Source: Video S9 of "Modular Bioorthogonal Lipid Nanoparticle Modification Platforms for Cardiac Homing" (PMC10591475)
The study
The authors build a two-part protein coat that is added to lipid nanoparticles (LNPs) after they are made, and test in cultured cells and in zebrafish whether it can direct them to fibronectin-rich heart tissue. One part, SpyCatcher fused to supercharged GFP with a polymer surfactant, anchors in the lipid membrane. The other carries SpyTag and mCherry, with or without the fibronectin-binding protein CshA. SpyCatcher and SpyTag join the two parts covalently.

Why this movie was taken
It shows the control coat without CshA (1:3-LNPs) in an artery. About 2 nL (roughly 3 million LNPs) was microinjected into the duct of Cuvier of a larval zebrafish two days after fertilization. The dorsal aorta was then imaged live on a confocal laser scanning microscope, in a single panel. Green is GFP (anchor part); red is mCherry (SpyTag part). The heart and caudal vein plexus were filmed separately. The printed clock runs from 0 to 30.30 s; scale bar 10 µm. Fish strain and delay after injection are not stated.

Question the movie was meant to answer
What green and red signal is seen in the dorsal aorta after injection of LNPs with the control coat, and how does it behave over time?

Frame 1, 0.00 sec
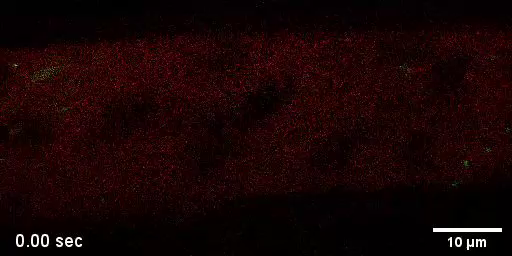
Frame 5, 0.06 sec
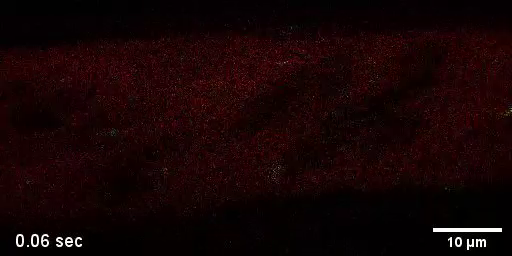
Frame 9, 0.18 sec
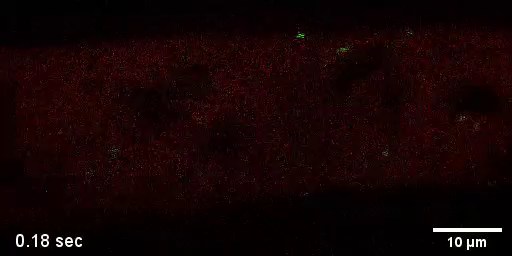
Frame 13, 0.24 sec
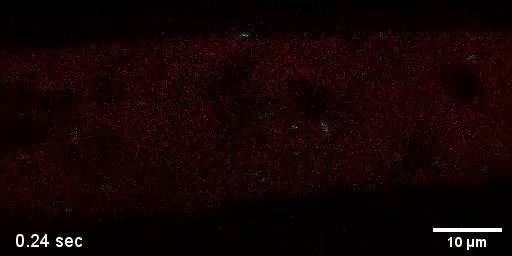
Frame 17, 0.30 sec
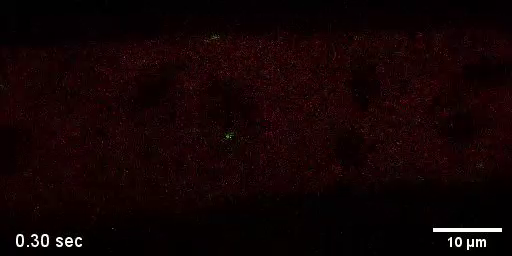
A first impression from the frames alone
The two coat parts partition differently: mCherry as plasma haze, GFP anchor as sparse bright objects. Seen: diffuse mCherry fills the plasma in every sampled frame, whereas the GFP haze is weak and bright GFP objects rarely show matching mCherry excess (about one in eleven by the notes). Known: SpyTag and SpyCatcher join covalently, so intact coat should show both. Inference: much plasma mCherry may be unjoined or detached from LNPs, or anionic surfaces may selectively strip the supercharged anchor. That would mean mCherry does not report LNP location and could bias targeting readouts. Detector gain, GFP-to-mCherry energy transfer and bleaching are alternatives.

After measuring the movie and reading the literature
Red haze and green specks overlap little
In one film of a fish artery after injection of nanoparticles with a two-part coat, the red part forms an even haze in the blood while 475 of 601 measured green speck detections show no detectable matching red, possibly because many of the two parts were never joined before injection.

The control coat has a green anchor meant to sit in the nanoparticle membrane and a red partner meant to be locked to it. An intact coat should show both colours together. The tests that would settle why it does not (a lipid label, analysis of the injected sample, bleed controls, two-colour correlation) are not available, so the cause below is inferred.

What is seen: in one aorta movie, red fills the plasma and is kept out of blood cells. Green arrives as 761 speck detections in 507 frames, whose footprints cover 1.0% of the lumen and hold 0.9% of the red.

Two points of the first reading change. The faint green haze is mostly compression noise, since it equals the empty blue channel. About half a grey level remains after correction, and on that estimate specks hold only about a third of the green, not nearly all. Second, 'one in eleven' mixes classes. I planted red-free specks in a real red haze and compressed them as a null. Of 601 detections, about 126 exceed it and 475 do not; among the brightest, 81% of 64 do. In the vein movie about 200 of 835 exceed it. Bright specks thus probably carry red, about a tenth of their green, unless GFP leaks into the red detector, which the green-only control cannot test. Dim specks could hide red below 0.1-0.2 of their green.

The pattern repeats in the vein and, by eye, the heart. 

The likeliest cause lies in the tube. The gel plot shows joined product at about 20% of lane intensity after a day and free red protein near half, so the stated 60% yield looks generous. Washing is 'if required' and unstated for fish.

Three things speak against it. The text describes filter washing for related samples. The haze is about 30% grainier than free protein, with 3.4 times the weak red spots, so some may be on particles. And the heart-binding version joins better, yet its haze is as bright (27.3), with 160 red-only and 11 green detections. I lower the explanation to 0.6.

The caution that plasma red may not mark particles is reasonable. Detachment or stripping in blood is untested. The authors state the green half of the story and show the pattern in Fig 6b. Label separation is a known hazard. Gains are unreported, so grey levels are not concentrations.

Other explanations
A. Red haze is unresolved 1:3-LNPs (0.17). For: S9 is grainier than free protein; 1:2-LNPs, with better joining, are grainier still (CV 0.092) and show similar haze. Against: such haze should carry GFP, yet true green haze is about 0.5 grey level against 23 red; gain or energy transfer could hide this. About 3 million LNPs in an assumed 60 nL of blood should look like separate spots (my estimate).
B. Joined coat leaves LNPs in blood (0.1). A joined unit would take GFP along, so green haze should be stronger, unless GFP is quenched or shown at low gain. No time course from injection.
C. Selective stripping or trapping of the supercharged anchor, or cleavage in vivo (0.08). No before/after sample; not tested by any movie.
D. Display gain, energy transfer, saturation or codec make the whole difference (0.05 alone, likely contributors). Codec explains the fine grey green haze; S12, S18 and the injected-signal test show it does not make the red haze or the specks.
E. Bright green specks are aggregates (complementary): concentrated 1-LNPs read 750 nm by DLS in Table S8. Against: 1:3-LNPs read 171 nm there, and the text says tenfold concentration had no significant effect on size.

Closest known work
PMC10591475 (opened, source): reports GFP-dominant 1:3-LNPs and unreacted 1, and displays the pattern in Fig 6b. 
Nearest other paper: PMC11936020 (opened at passages): dual-labelled liposomes; labels separate in serum and cells, and only coincident signals identify a particle. Same principle; differs in lipid dyes, cultured cells and true dissociation. 
PMC6063868 (opened at passages): PEG-lipid detaches from nanocrystals under flow and with endothelial cells; different chemistry, in vitro. 
PMC10059031 and PMC8399891 (abstract openings only): label release can mislead biodistribution. 
Left as new: a per-speck measure of red in one 1:3-LNP aorta movie and one vein movie, and the link to Fig S8. Five searches found no measurement of SpyTag/SpyCatcher coat parts separating in zebrafish blood.

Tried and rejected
Raw green level as GFP haze: blue is equal. Within-lumen covariation of G-B with R-B: slopes -0.0115 (S9) and -0.0179 (S18), at the codec floor, so it does not show green haze following plasma. Random-position null for red at specks: too narrow, since half of red-free S12 objects fall below it and 10% above; replaced by S12 and simulated nulls. Negative red at dim specks as plasma exclusion: 20-34% fall below the S12 null, but simulation gives -0.4 to -6 without any true deficit, so no claim is made. Duplicate frames: none among kept frames. Bleaching: red falls about 9%.

